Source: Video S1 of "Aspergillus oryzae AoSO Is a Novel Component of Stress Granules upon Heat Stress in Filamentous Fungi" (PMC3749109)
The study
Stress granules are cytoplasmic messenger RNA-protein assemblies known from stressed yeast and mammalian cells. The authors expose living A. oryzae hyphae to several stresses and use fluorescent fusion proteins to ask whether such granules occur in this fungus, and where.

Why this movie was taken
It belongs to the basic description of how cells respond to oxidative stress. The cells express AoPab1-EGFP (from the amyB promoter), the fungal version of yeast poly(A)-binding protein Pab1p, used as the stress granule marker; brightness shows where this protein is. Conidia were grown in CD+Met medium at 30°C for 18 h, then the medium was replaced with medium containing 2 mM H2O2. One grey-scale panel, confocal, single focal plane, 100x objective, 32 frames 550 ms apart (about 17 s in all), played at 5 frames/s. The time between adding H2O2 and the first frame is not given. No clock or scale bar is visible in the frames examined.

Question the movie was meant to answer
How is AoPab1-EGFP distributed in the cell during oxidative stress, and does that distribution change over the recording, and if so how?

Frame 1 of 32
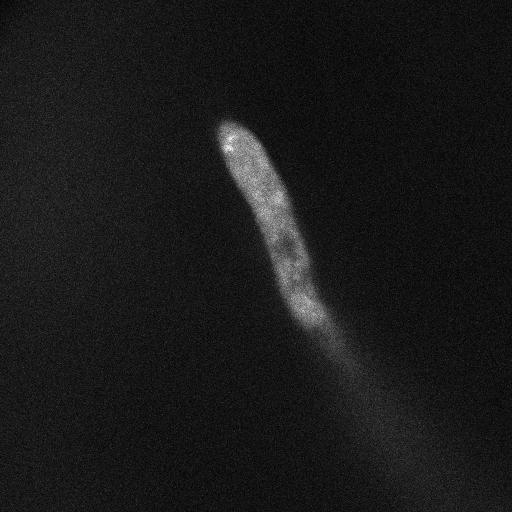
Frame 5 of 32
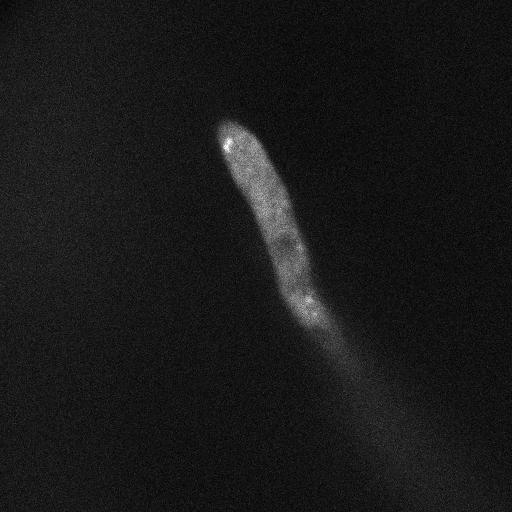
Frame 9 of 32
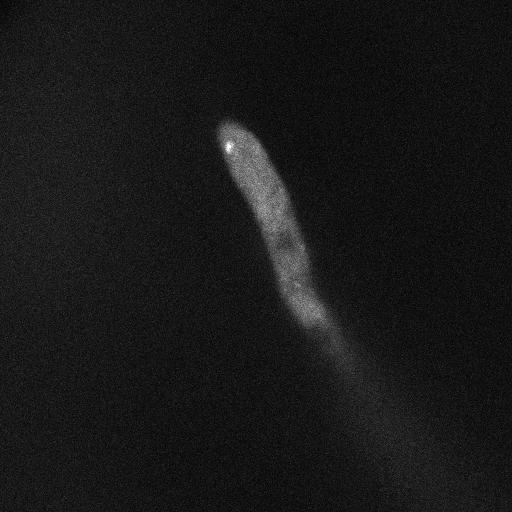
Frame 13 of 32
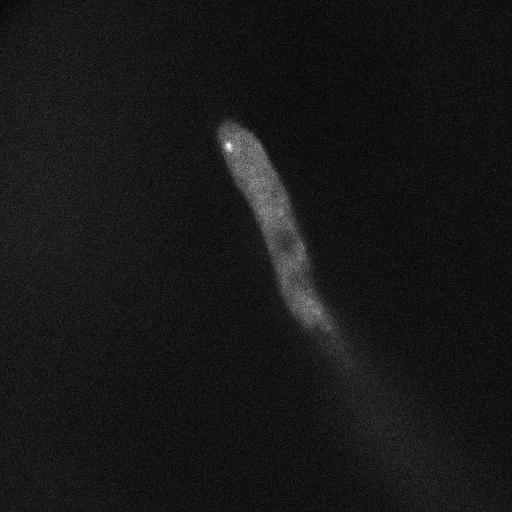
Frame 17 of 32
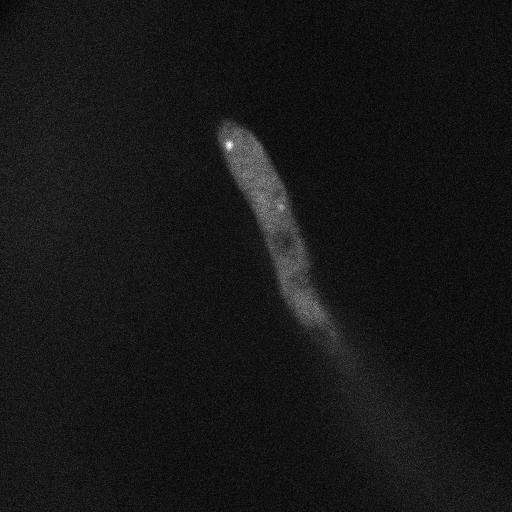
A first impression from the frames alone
The brightest AoPab1 assembly stays off-axis at the tip throughout. Seen: the assembly is present from the first frame. Its bright material stays in one small area beside one flank, just behind the apex, and wanders by about a tenth of the hypha's width or less once it is a single spot. It never centres or moves rearward. Known: classical stress granules in yeast and mammalian cells are scattered in the cytoplasm, whereas hyphal tips contain polarised actin, microtubule ends, endocytic sites and vesicle traffic. Inference: the apex may nucleate or hold these assemblies through cytoskeletal tethering, the subapical endocytic collar, crowding, or local mRNA supply. It could serve to park tip mRNAs for quick restart after stress. One hypha with no unstressed frame cannot show that H2O2 put it there.

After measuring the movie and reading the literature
Tip stress granule beside one flank, briefly
In one peroxide-treated fungal hypha a bright stress granule hovered beside one side of the tip for 17 seconds, but the same paper already reports tip granules and shows others changing sides or leaving the tip, so this spot is not a fixed address.

What could not be tested comes first: there is no cytoskeletal marker, drug, three-dimensional stack or unstressed movie, so no cause for the granule's position can be shown. All main-movie numbers come from one granule in one hypha over 17 s.

The reader described the pixels well. Two bright AoPab1-EGFP clumps behind the apex join by frame 8; the spot then stays about 24 px behind the apex and 9 px off the midline of a hypha about 42 px wide. Its range is 4-6 px, with no rearward trend; cell drift is at most 0.55 px. It lies half-way from midline to edge, 7-12 px inside the outline, so it is not visibly stuck to the wall, and it creeps about 1 px towards the axis. The mean-square displacement levels off after about 2 s. A random walk with this step is so bounded in 0.3-0.4% of runs, or 1-9% if much of the step is noise. Frame 32 is a composite.

A fixed side of the tip does not follow. In the one other oxidative-stress movie the granule starts near the apex, mildly off-axis, and then moves along the axis more than 90 px behind the apex by frame 60. In the paper's Fig. 2 the main granule is left, central, left, right and near-central in turn between 12 and 30 min. A random position in a round cross-section lies this far off-axis about a third of the time.

Some results favour the reader. In Fig. 2 the granule remains in the tip region at each panel for 18 min, and the heat-stress granule in S3 stays off-axis for 100 frames. Tip retention is therefore real in some cells; a preferred flank is not shown. Against a general hold, S2's granule showed no confinement even while near the tip, so confinement appears in 1 of 2 oxidative movies. Cytoplasmic caging and a transient tether both remain possible.

The main biological message, stress granules favouring the tip unlike in yeast and mammalian cells, is the source paper's own conclusion, with unstressed controls, a heat-stress distance plot and the tip-mRNA hypothesis. A later study finds actin mRNA enriched at A. oryzae tips, compatible with that hypothesis. What is left as new is a small measurement of offset and short-time wander in one granule. Inference: an ordinary tip granule, filmed briefly.

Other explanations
(1) Temporary tether to cytoskeleton or endocytic collar (about 10%). For: bounded MSD in 1 of 1 oxidative granule that stayed. Against: S2's granule shows no such bound; centre 7-12 px from the outline; no marker or drug. A permanent flank anchor is contradicted by Fig. 2 and S2. (2) Passive caging by crowded cytoplasm or organelles (about 15%). For: confined motion; S3 granule nearly still (MSD 0.2-1.0 px2) beside a dark body. Against: no dark body beside the main-movie granule. (3) Local mRNA supply: could explain tip placement but not flank; the authors' own proposal; actA mRNA is mainly at A. oryzae tips, amyB mRNA excluded. Untested, compatible with the best explanation. (4) Artefact: drift rejected; one focal plane means depth is unknown, so off-axis distance is a projection. (5) Not stress-induced: not testable in this movie; published unstressed hyphae show diffuse AoPab1 (Fig. 1A, Fig. 3). Rivals 1 and 2 concern confinement and can hold beside the best explanation.

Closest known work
PMC3749109 (source, opened; nearest): same movie, tip localisation, contrast with yeast/mammals, mRNA hypothesis, heat distance plot, fusion and long-distance movement. What is left as new: only the numbers for flank offset and bounded 13-s wander, in 1 granule. PMC7536267 (opened, keyword passages): A. oryzae smFISH, actA mRNA mainly at tip, amyB mRNA excluded; supports possible local mRNA supply, no Pab1/Pub1 or stress-granule passage returned. Not opened, abstracts only: PMC2848848 (Pab1 and partners in yeast stress granules), PMC7889276 (subapical endocytic collar), PMC10688622 (cytoskeletal mRNA transport in fungal hyphae); leads, not tests.

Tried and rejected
Drift as cause: rejected (at most 0.55 px). Threshold-dependent offset: rejected. Tracker blind to motion: rejected, it follows S2 for 111 px and finds S3 nearly still. My own earlier reading that S2 first pauses like the main movie: dropped, its first 20 frames fit free diffusion. Free diffusion in the main movie: disfavoured, not excluded (0.3-9%). Same null in S3 gives 7-25% despite obvious stillness, because its step is near noise level: the null is weak for still granules. First S2 geometry failed because the grey padding was segmented; redone with the panel cropped. Off-axis position as non-random: not shown (28-39% by chance). Frame 32 as a time point: rejected. Searches for closer papers on hyphal-tip or Aspergillus Pab1 granules found none.

